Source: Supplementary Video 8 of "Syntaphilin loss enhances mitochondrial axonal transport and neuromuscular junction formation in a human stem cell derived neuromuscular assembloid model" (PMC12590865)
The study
The authors build human neuromuscular assembloids from stem cell derived spinal cord organoids and primary skeletal muscle spheroids. They use CRISPR-Cas9 to knock out syntaphilin (SNPH), an axonal protein associated with mitochondria, in the stem cells, and test what its loss does in motor neurons and at neuromuscular junctions.

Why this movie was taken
It is part of the live imaging of mitochondria in axons, and is the SNPH knockout counterpart of a wild-type movie (Video 7). The cells are motor neurons differentiated from RC17 human embryonic stem cells and grown in 2D. A lentivirus expresses mitochondria-targeted dsRed2, so bright signal (shown in greyscale) marks mitochondria. The single narrow panel (1192 by 20 pixels) is probably one axon segment; whether it was straightened, and which end faces the cell body, is not stated. Widefield fluorescence, one frame every 3 s for 5 min (101 frames), 37 °C. Cultures of one and three weeks were imaged; which this is is not stated. No scale bar or clock.

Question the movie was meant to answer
What do individual mitochondria do over time along the axon of a knockout motor neuron: which, if any, change position, in which direction and how fast?

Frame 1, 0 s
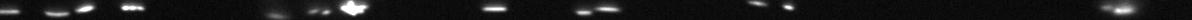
This axon of a human motor neuron carries its mitochondria as separate short organelles, made visible by dsRed2 in their matrix; the axon itself is unlabelled. In axons generally, kinesin-1, coupled through Miro and TRAK adaptors, hauls mitochondria outward along microtubules and dynein brings them back, yet most sit still at any moment, supplying ATP and buffering calcium locally. Work in rodent neurons identified syntaphilin as a static anchor that ties axonal mitochondria to microtubules and can oppose kinesin-1. With SNPH knocked out, that brake should be missing, so the test is whether these mitochondria travel more, or whether other holds, such as actin tethering or unengaged motors, keep them parked.

At the start, roughly a dozen mitochondria or small groups are spread unevenly, crowded along one half of the segment, with a long stretch empty of labelled mitochondria before a lone group near the other end. Most are short rods or dots; one much brighter, thicker body is probably several mitochondria clustered together. The close-up shows three lobes in line, either abutting mitochondria or one constricted organelle, which widefield resolution cannot separate. A single frame cannot tell anchored mitochondria from moving ones, and with the cell body's side unknown, any movement cannot yet be called anterograde or retrograde.

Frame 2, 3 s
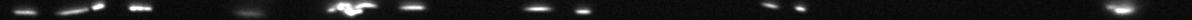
Mitochondria in this knockout axon are not all parked: within 3 s several change position while others hold still. In the middle of the segment, one rod's place empties and a rod appears a little nearer the lone group. If this is the same mitochondrion, it made a motor-like run. But another rod has appeared beside the bright cluster, and the dot-and-rod pair beyond has lost its rod, so two rods may instead have run toward the crowded end. A 3 s gap cannot settle which.

A faint mitochondrion probably shifted toward the crowded end, while those at that end and a distant pair edged modestly the other way. Such shared small steps could be axon movement, although the dot and the lone group barely moved, arguing against uniform drift. Two small bodies now lie against the cluster, which looks broader; contact does not show fusion. Without the wild-type comparison, this mobility cannot be credited to syntaphilin loss.

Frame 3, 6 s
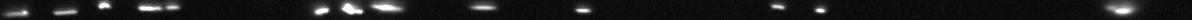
Several mitochondria in this axon appear to be running the same way, toward the crowded end, which favours the earlier note's second reading. The mid-axon rod beside the dot leaves its place and reappears about two rod lengths closer to the cluster, the next rod has closed on the cluster too, and the faint mitochondrion has probably moved up against a rod nearer the end. If these rods are 1–2 µm long, that is around 1 µm/s, fitting motor transport; because axonal microtubules share one polarity, a single motor type, kinesin or dynein, probably drives them.

The cluster loosens: a small body now lies apart on its crowded-end side and the overlying rod has left, though which body is which is unclear. Its core remains, so it was at least partly separate organelles in contact. The distant pair creeps the opposite way and spreads apart, while the dot and lone group stay put, so uniform drift cannot explain these movements. Some mitochondria therefore stay parked without syntaphilin.

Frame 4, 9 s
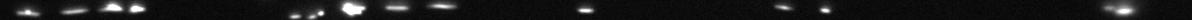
The same-direction runs continue, so at least two mitochondria here are being carried persistently. The mid-axon rod takes another step of about one and a half rod lengths toward the crowded end, somewhat shorter than its last one, and is probably the same organelle. Nearer that end, the faint mitochondrion probably overtakes the three-lobed rod it had reached and runs on to the small body ahead. Brightness supports this: the body left behind is as bright as the three-lobed rod, now more compact and shifted only slightly, while a dim tail has joined the small body. A fast cargo passing a nearly idle one suggests that motors pull each separately on shared tracks.

On the crowded-end side of the cluster, one small body gives way to two or three smaller ones slightly farther away. They may be a bunched group spreading out or a new departure from the cluster; this does not show fission.

The cluster core, dot and lone group stay put. The endmost mitochondria and the distant pair creep the other way in small steps, but the pair no longer spreads, so slight axon movement could account for that creep.

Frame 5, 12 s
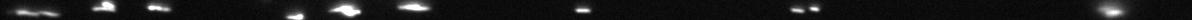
Transport in this axon now looks less uniform: the distant pair closes to under half its spacing, its two mitochondria shifting toward each other. Opposite steps cannot come from the axon sliding, so axon movement does not explain this pair; each member is probably pulled separately, or a stretch between them relaxed.

In mid-axon, two rods give way to one beside the cluster, which has lengthened toward the crowded end. Probably the leading rod ran onto the cluster and the trailing one followed with a shorter step, though the two rods could instead overlap. The small bodies beyond the cluster are reduced to one, by bunching, rejoining the cluster or departure.

Nearer the end, one mitochondrion has probably closed up on the endmost one. The compact three-lobed body lengthens again and moves about a rod length toward the cluster, keeping its brightness, so it probably reversed rather than being replaced. The dim rod beside the small bright body does not follow and still overlaps it. Neither fusion nor fission is shown. The mid-axon dot stays parked.

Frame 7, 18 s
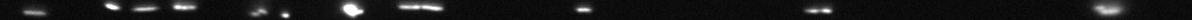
Traffic in this axon is now clearly two-way. A three-lobed mitochondrion, recognisable throughout, moves toward the cluster by about one rod length in 6 s, much slower than the earlier runs. Meanwhile, small bodies ahead of it separate: one stays near its starting place while a fainter part shifts toward the crowded end. Kinesin and dynein are therefore probably both active along this stretch, though which serves which direction remains unknown.

Behind the three-lobed organelle, a bright body with a dim tail resolves into a dot and a rod displaced toward the cluster, probably neighbours separating rather than fission. A faint mitochondrion at the very end appears briefly and is gone, perhaps out of the segment.

Beside the cluster, two rods now lie end to end and hold still, so my 12 s alternative, overlapping rods, looks likelier than the leading one joining the cluster. Their earlier run has paused without syntaphilin. The distant pair steps outward together, then nearly stops; the mid-axon dot stays parked.

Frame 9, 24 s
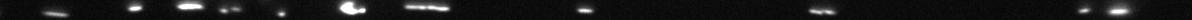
Two-way traffic intensifies in bursts in this axon. Near the crowded end, a dot and the rod ahead of it each jump a little over one rod length toward the cluster in 3 s. The rod probably catches up with the three-lobed mitochondrion, whose lobes give way to one longer, brighter body that then advances slightly. Overlap explains this as well as fusion would. The dot stops after its jump, while the endmost mitochondrion moves the same way more steadily. The faint pair makes a similar jump toward the crowded end, then slows, while the dot near it barely shifts. Such stop-and-go fits motors engaging and releasing individual cargoes.

The lone group, parked until now, splits: a small body moves toward the crowded end as the larger one edges away, so it probably held separate mitochondria, though fission is possible. The distant pair closes and reopens with little net travel. The cluster core and mid-axon dot stay parked without syntaphilin, implying other holds or idle motors.

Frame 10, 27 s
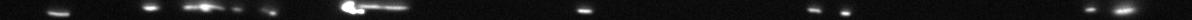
The two end-to-end rods beside the cluster resume their run, so their stop was a pause rather than docking. They advance together about two rod lengths toward the crowded end in 3 s, much like the mid-axon rod's earlier steps, and the leading rod now touches or overlaps the cluster. Their shared step and unbroken contact suggest linked mitochondria, or one constricted organelle, pulled as one cargo, probably by motors re-engaging after the pause.

Near the crowded end, the bright body formed at 24 s spreads into a longer, dimmer, lobed chain reaching toward the cluster, which favours overlap there over fusion, though stretching is possible. The dot behind it steps the same way, while a faint body nearer the cluster probably moves oppositely, keeping traffic two-way.

In the distant pair, one member jumps outward while its partner stays put, so each is moved independently. The two parts of the lone group edge outward together, reversing the small body's earlier direction; local axon movement could explain that. The cluster core and mid-axon dot remain parked.

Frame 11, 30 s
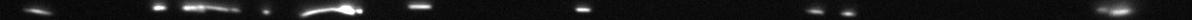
The two rods beside the cluster part company, which weakens my 27 s idea of one shared cargo. One rod now lies alone about a rod length back toward the mid-axon dot, while the cluster has gained a long, curved tail toward the crowded end. Most simply, the leading rod ran past the cluster while the trailing one reversed, so any link was temporary and different motors won on each. Alternatively, both rods passed and the isolated one left the cluster. The cluster's core keeps its place but loses its upper bulge, so some of its own mitochondria may have slid out into the tail; membrane stretching would look similar.

The endmost mitochondrion reverses too, moving about half a rod length or more toward its end of the segment, while the dot behind it advances slightly toward the cluster. The lone group's parts close up again, the smaller one doing most of the moving. The mid-axon dot and distant pair hardly change.

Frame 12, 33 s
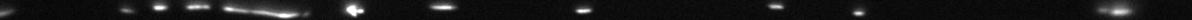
A long mitochondrial body pulls clear of the cluster and runs toward the crowded end, covering roughly two to three rod lengths in 3 s, among the fastest steps so far. The compact core stays put, so the 30 s tail was probably separate mitochondria lying across it rather than stretched core membrane. Its thin, extended shape suggests pulling by motors, but overlap with part of the lobed chain, which is now shorter, could add length. The small dot in its path is no longer distinct; it may be hidden, or be the faint body now trailing behind.

The isolated rod moves another rod length toward the parked mid-axon dot, supporting reversal at 30 s. The distant pair splits in opposite directions, its nearer member moving farther, so axon sliding cannot explain it.

The endmost mitochondrion probably continues its reversed run and is leaving the segment. A new faint dot behind the crowded-end dot has an uncertain origin. The lone group hardly changes.

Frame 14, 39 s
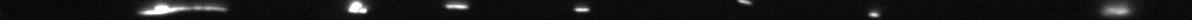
Mitochondria keep running out of this axon's crowded end, which now loses its outermost members. The long body that cleared the cluster continues that way: its trailing end advances about two rod lengths in the first 3 s and a little over one in the next, a slight slowing that still fits motor transport. It runs onto the rod and then the dot ahead, making one bright body with a thin tail. Overlap explains this without fusion, though fusion cannot be excluded. The faint small mitochondrion probably sprints about three rod lengths toward the end and leaves the segment, although the endmost organelle briefly re-entering would look similar.

The reversed rod moves half a rod length farther toward the mid-axon dot, then stops. The distant pair separates again, its nearer member making most of its move early and its partner creeping outward, so opposing pulls persist. The cluster core and mid-axon dot remain essentially parked without syntaphilin. The lone group's parts blur together, probably through defocus.

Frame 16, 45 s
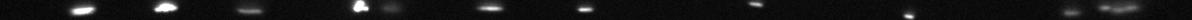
Mitochondria bunched near the crowded end disperse in opposite directions, so the body seen at 39 s was overlapping organelles rather than a fused one. One bright mitochondrion runs about two rod lengths toward the crowded end, then slightly less, becoming more compact. A second body stays put after the first step, parked. The dim thin tail draws back toward the cluster, about one rod length per 3 s, so either the earlier runner reversed or another mitochondrion left the pile. Opposite motors probably won on these neighbours.

The rod heading for the mid-axon dot starts again and speeds up, making its 39 s stop a pause. A faint body appears beside the cluster on that side, perhaps released from it or newly in focus.

Both members of the distant pair move toward the lone group, the farther one fastest. The lone group sheds a small body toward the crowded end and its remainder shows two parts, supporting several separate mitochondria. The cluster core and mid-axon dot barely shift.

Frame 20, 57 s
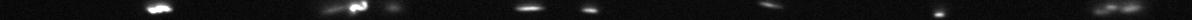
The crowded end of this axon empties as its outermost mitochondria run out. The bright body made compact at 45 s gives way to two dimmer rods, so it was probably two overlapping organelles, though fission is possible; both leave by 54 s, the later one covering about two rod lengths in one step. Only one bright body remains parked there, barely creeping; it is brighter than any single rod nearby, so it is probably several mitochondria piled together.

Opposite traffic continues: the thin dim rod advances toward the cluster, speeding up from about half a rod length per step to more than one, and reaches it. The rod heading for the mid-axon dot slows, probably steps back almost a rod length, then leaps forward, as expected when opposing motors alternate on one cargo. The cluster briefly resolves into a compact body and a rod, which supports separate parts.

The distant pair's farther member and the lone group's shed body make matching moves, ending with the latter rejoining its group. Local axon movement could explain this, since both start and slow together, but the rest of the lone group shifts less.

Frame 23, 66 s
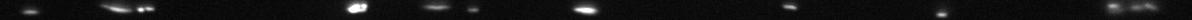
The last bright body near the crowded end is a pile of several mitochondria: it holds still to 60 s, then comes apart. A rod runs out of it by 63 s and takes another step of similar size, over two rod lengths per 3 s, toward the crowded end. A long, thin body follows, probably passing the small dot, and only two small bodies remain. Overlapping cargoes released in turn to one motor type explain this best, though fission is possible.

In the opposite direction, the dim thin rod probably crosses the cluster and continues toward the mid-axon dot behind a small body. Both then advance nearly two rod lengths together, keeping their spacing, while the cluster core stays put, so it does not block passing traffic.

The reversed rod makes a steady run onto the mid-axon dot and stops there, forming one brighter body; overlap suffices without fusion. Farther out, the lone group spreads slightly and its single neighbours barely move.

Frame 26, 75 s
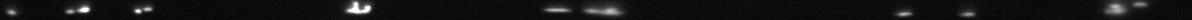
Outward and return traffic continue in this axon, and a pile again breaks its run of stillness. The dim rod advances steadily toward the lone group, nearly two rod lengths per 3 s, consistent with sustained motor pulling. The small body ahead reaches the mid-axon pile by 72 s, as that pile lengthens and then shifts away from the cluster. Probably the arriving cargo merely overlaps it while some of its members move on; whether the long-parked dot moves too is hidden.

In the distant pair, the nearer mitochondrion creeps, then leaps about three rod lengths at 75 s, while its partner starts only then, by roughly one. Their unequal moves favour separate pulls over axon sliding alone.

Near the crowded end, the long body stalls or slips back slightly, then resumes its run, ending as a bright body with a small one ahead. Overlapping organelles separating, compaction or fission could each produce this. The outermost rod leaves by 69 s; a dot then edges in, either that rod reversing or another arriving. The cluster core rearranges in place.

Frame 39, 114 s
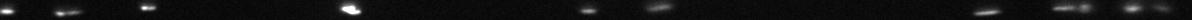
The pile at mid-axon is only a brief stop for passing mitochondria. A small faint body, as dim as the one that arrived by 72 s, is already beyond it at 78 s, while the dim rod runs on. By 87 s a rod as bright as the dim one leaves the same way; of the bodies left, one stays almost still and one creeps. The departing rod continues toward the lone group to 114 s at more than one rod length per 3 s, without a visible stop, which fits sustained pulling by one motor type.

The small leader reaches the nearer member of the distant pair at about 102 s. From then a single body with their summed brightness runs on and nothing stays at the member's place, so the two probably travel superimposed, perhaps linked; fusion cannot be excluded. The farther member nears the lone group by 102 s, so mitochondria now gather there.

A faint body emerges from the cluster by 81 s, runs to beside the parked mid-axon body by 96 s, then probably reverses and rejoins the cluster by 108 s; a second departure is possible. Near the crowded end, neighbours meet, separate and reverse with little net travel, while one small pair and the cluster core stay parked without syntaphilin.

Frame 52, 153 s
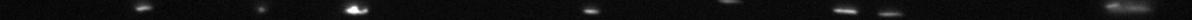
One mitochondrion makes the longest sustained run so far in this axon. A faint, fast body, probably the rod beside the crowded-end dot (or part of the small pair), covers about two rod lengths per 3 s toward the lone group from 117 to 147 s, passing both the cluster and the parked mid-axon body. It slows for one step at 150 s and is running again at 153 s. Such speed and persistence fit one motor type staying engaged, with the parked organelles leaving the track open.

The creeping rod ahead pauses at 126–132 s, leaps, then creeps again. The earlier runner reaches the gathering near the lone group by 120 s and pauses. It then probably moves outward with its neighbours into one blurred group, still from 147 s; overlap suffices without fusion.

Opposing traffic persists: a small body appears from the lone-group side by 144 s and sprints toward mid-axon at two to four rod lengths per 3 s, while another probably leaves the cluster for the crowded end, then reverses. The outermost mitochondria exit. The cluster core, mid-axon body and one member of the small pair stay parked without syntaphilin.

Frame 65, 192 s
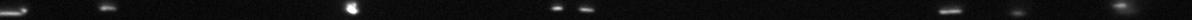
The long-distance runner now crosses an oncoming mitochondrion, so opposing motors share one stretch of this axon. The two meet at about 156 s. Steady speeds on both sides favour simple passing, though their identities could swap. The runner goes on past the bright creeping rod at about two rod lengths per 3 s and nears the lone group by 174 s, having covered about four fifths of the segment since 117 s. The oncoming body passes the parked mid-axon mitochondrion, slows, then reverses after about 180 s and returns toward it, probably because the opposite motor type took over. The bright rod creeps toward the lone group in uneven steps with one slip back.

The faint dot that had left the cluster holds still until about 165 s, then runs steadily past a nearly stationary rod toward the crowded end, so its stop was a pause. That rod, probably the small pair's member parked for two minutes, starts the same way after about 180 s, so its holding was temporary too. A long body enters at that end.

The lone group compacts: one body leaves outward by 183 s and a dim one heads toward mid-axon. The cluster core remains parked without syntaphilin.

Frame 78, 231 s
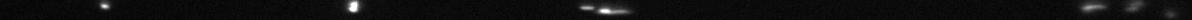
Traffic in this axon now runs mostly toward the lone group. The long body that entered at the crowded end crosses over half the segment, averaging about two rod lengths per 3 s. It slows somewhat while passing the cluster but shows no stop, then by 231 s overlaps a small body just beyond the parked mid-axon mitochondrion. Its largely kept length suggests one organelle under sustained pulling by a single motor type.

That small body, the earlier reverser, reaches the parked mitochondrion by 204 s, waits beside it until about 219 s, then slips past, so their contact was neither fusion nor permanent docking. The creeping rod farther out slips back about one rod length, pauses, then makes a steady run into the lone group. A dim body ahead of it sprints outward, then slows. Beyond the group, faint bodies move on out of the segment.

Near the crowded end, a rod becomes a dot as the long body passes, with almost unchanged brightness, so it probably shortened or turned end-on rather than leaving, and then it parks. The cluster core and mid-axon mitochondrion stay parked without syntaphilin.

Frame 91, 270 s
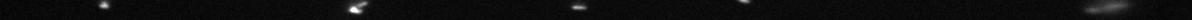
The long mitochondrion completes its crossing, the clearest sustained run in this knockout axon. After leaving the overlap beside the parked mid-axon organelle, it covers about one and a half of its own lengths per 3 s, meets the lone group by 258 s, and is probably the similar body beyond it at 264 s, gone by 270 s. Matching length and unbroken pace favour one organelle passing through over an exchange with the group, and fit one motor type staying engaged.

The small body it overlapped travels with it until about 237 s, then drops behind and slows to a creep. The two therefore separated without lasting fusion; the small one probably hitched briefly or lost its own motor pull.

In the lone group, the outermost body leaves by 252 s and the others merge into a blur. The cluster opens into a core and a side arm that rearrange in place. The crowded-end dot and mid-axon mitochondrion show only small, partly shared shifts, so parking persists without syntaphilin.

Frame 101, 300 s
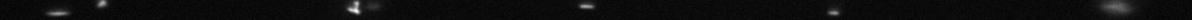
The small mitochondrion that fell behind the long runner resumes travel toward the lone group, so its earlier creep was not a permanent loss of motor drive. It covers about two of its lengths in one step by 273 s, waits to 279 s, makes a longer run of roughly three lengths by 285 s, then slows to a creep, as expected if motors on one cargo engage intermittently.

Near the crowded end, a rod enters the segment by 297 s and runs toward the parked body, nearly a rod length by 300 s. It did not come from that body, which is still arched and hardly dimmer at 297 s and becomes compact only at 300 s, probably by changing shape or tilt. A dim body appears beside the cluster by 291 s and stays there, perhaps the side arm dropping out of focus. The lone group's inner member edges outward until the group blurs together.

The cluster core and mid-axon mitochondrion end close to where they began the interval. Across five minutes, this knockout axon supports two-way, stop-and-go transport and long runs past parked organelles, so some holding persists without syntaphilin; this movie alone cannot tell whether mobility increased.

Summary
Motors carry mitochondria both ways along this SNPH-knockout motor axon, probably kinesin in one direction and dynein in the other on microtubules of shared polarity. From 3 to 12 s, rods run toward the crowded end; by 18 s, traffic is clearly two-way. Cargoes pause, restart and sometimes reverse, as expected if motors engage intermittently or alternate. Between 30 and 66 s, bodies leave the cluster, piles near the crowded end come apart, and several mitochondria run out of the segment. Later, long runs head mostly toward the lone group: a rod from 87 to 117 s, a faint body from 117 to 174 s, and a long mitochondrion that enters by 192 s and leaves after 264 s. The cluster core stays parked throughout, as does a mid-axon mitochondrion, though overlapping cargoes hide it around 63–84 s. Contacts mostly end in separation; one pair moves on together after 102 s, but none demonstrates fusion. Fewer bodies remain at 300 s than at 0 s.

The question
The movie answers it partly. Most mitochondria change position at some time, in both directions, while the cluster core and mid-axon body essentially do not (0, 18, 39, 114 and 300 s). Fast runs cover about two rod lengths per 3 s, roughly 1 µm/s if rods are 1–2 µm long; others creep or wait. The clearest runs are at 87–117, 117–174 and 192–264 s. Absolute speed and anterograde or retrograde direction remain unknown without a scale or the cell body's side, and overlaps blur some identities. In the wild-type movie (Video 7), about seven bodies keep their places for five minutes, sharing a slow drift, while a few others run between them; here only three sites stay occupied. That fits fewer anchors without syntaphilin, which in vitro stalls both kinesin and dynein (PMC10011603), but one axon of each, of unstated age, cannot establish the effect.

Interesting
1. The cluster core and mid-axon body stay parked while traffic passes, and the lone group's site stays occupied though its members change. A small pair near the crowded end also parks for two minutes before its last member leaves. This could mean syntaphilin-independent holding, through actin, ER contacts or idle motors. Parking is nearly certain; its cause is a guess. One actin route, through myosin VI, is reported to act via syntaphilin (PMC10296243), so another, such as Myo19, would be likelier here. Disrupting actin or blocking Miro-TRAK coupling during imaging, with ER and actin labelled, would help separate these.

2. Mitochondria pause at piles and beside the parked mid-axon body, then leave, but they also pause on bare stretches (126–132, 150–165 and 258–270 s), and the fastest runners pass parked bodies without stopping. Pauses therefore look more like motors disengaging than fixed stops, though presynaptic or calcium-rich sites are not excluded. Confidence is moderate. Mapping pauses in many axons alongside synaptic and calcium reporters would test it.

3. Net traffic shifts from the crowded end toward the lone group, and the segment loses mitochondria by visible exits at both ends. Even the parked mid-axon body dims by nearly half, so some faint bodies may have been lost from view as well. The shift could be changing motor balance or chance in one axon; confidence is low. Longer recordings with both ends followed, the cell body located and illumination varied would decide. Photoactivating single mitochondria would settle identities.

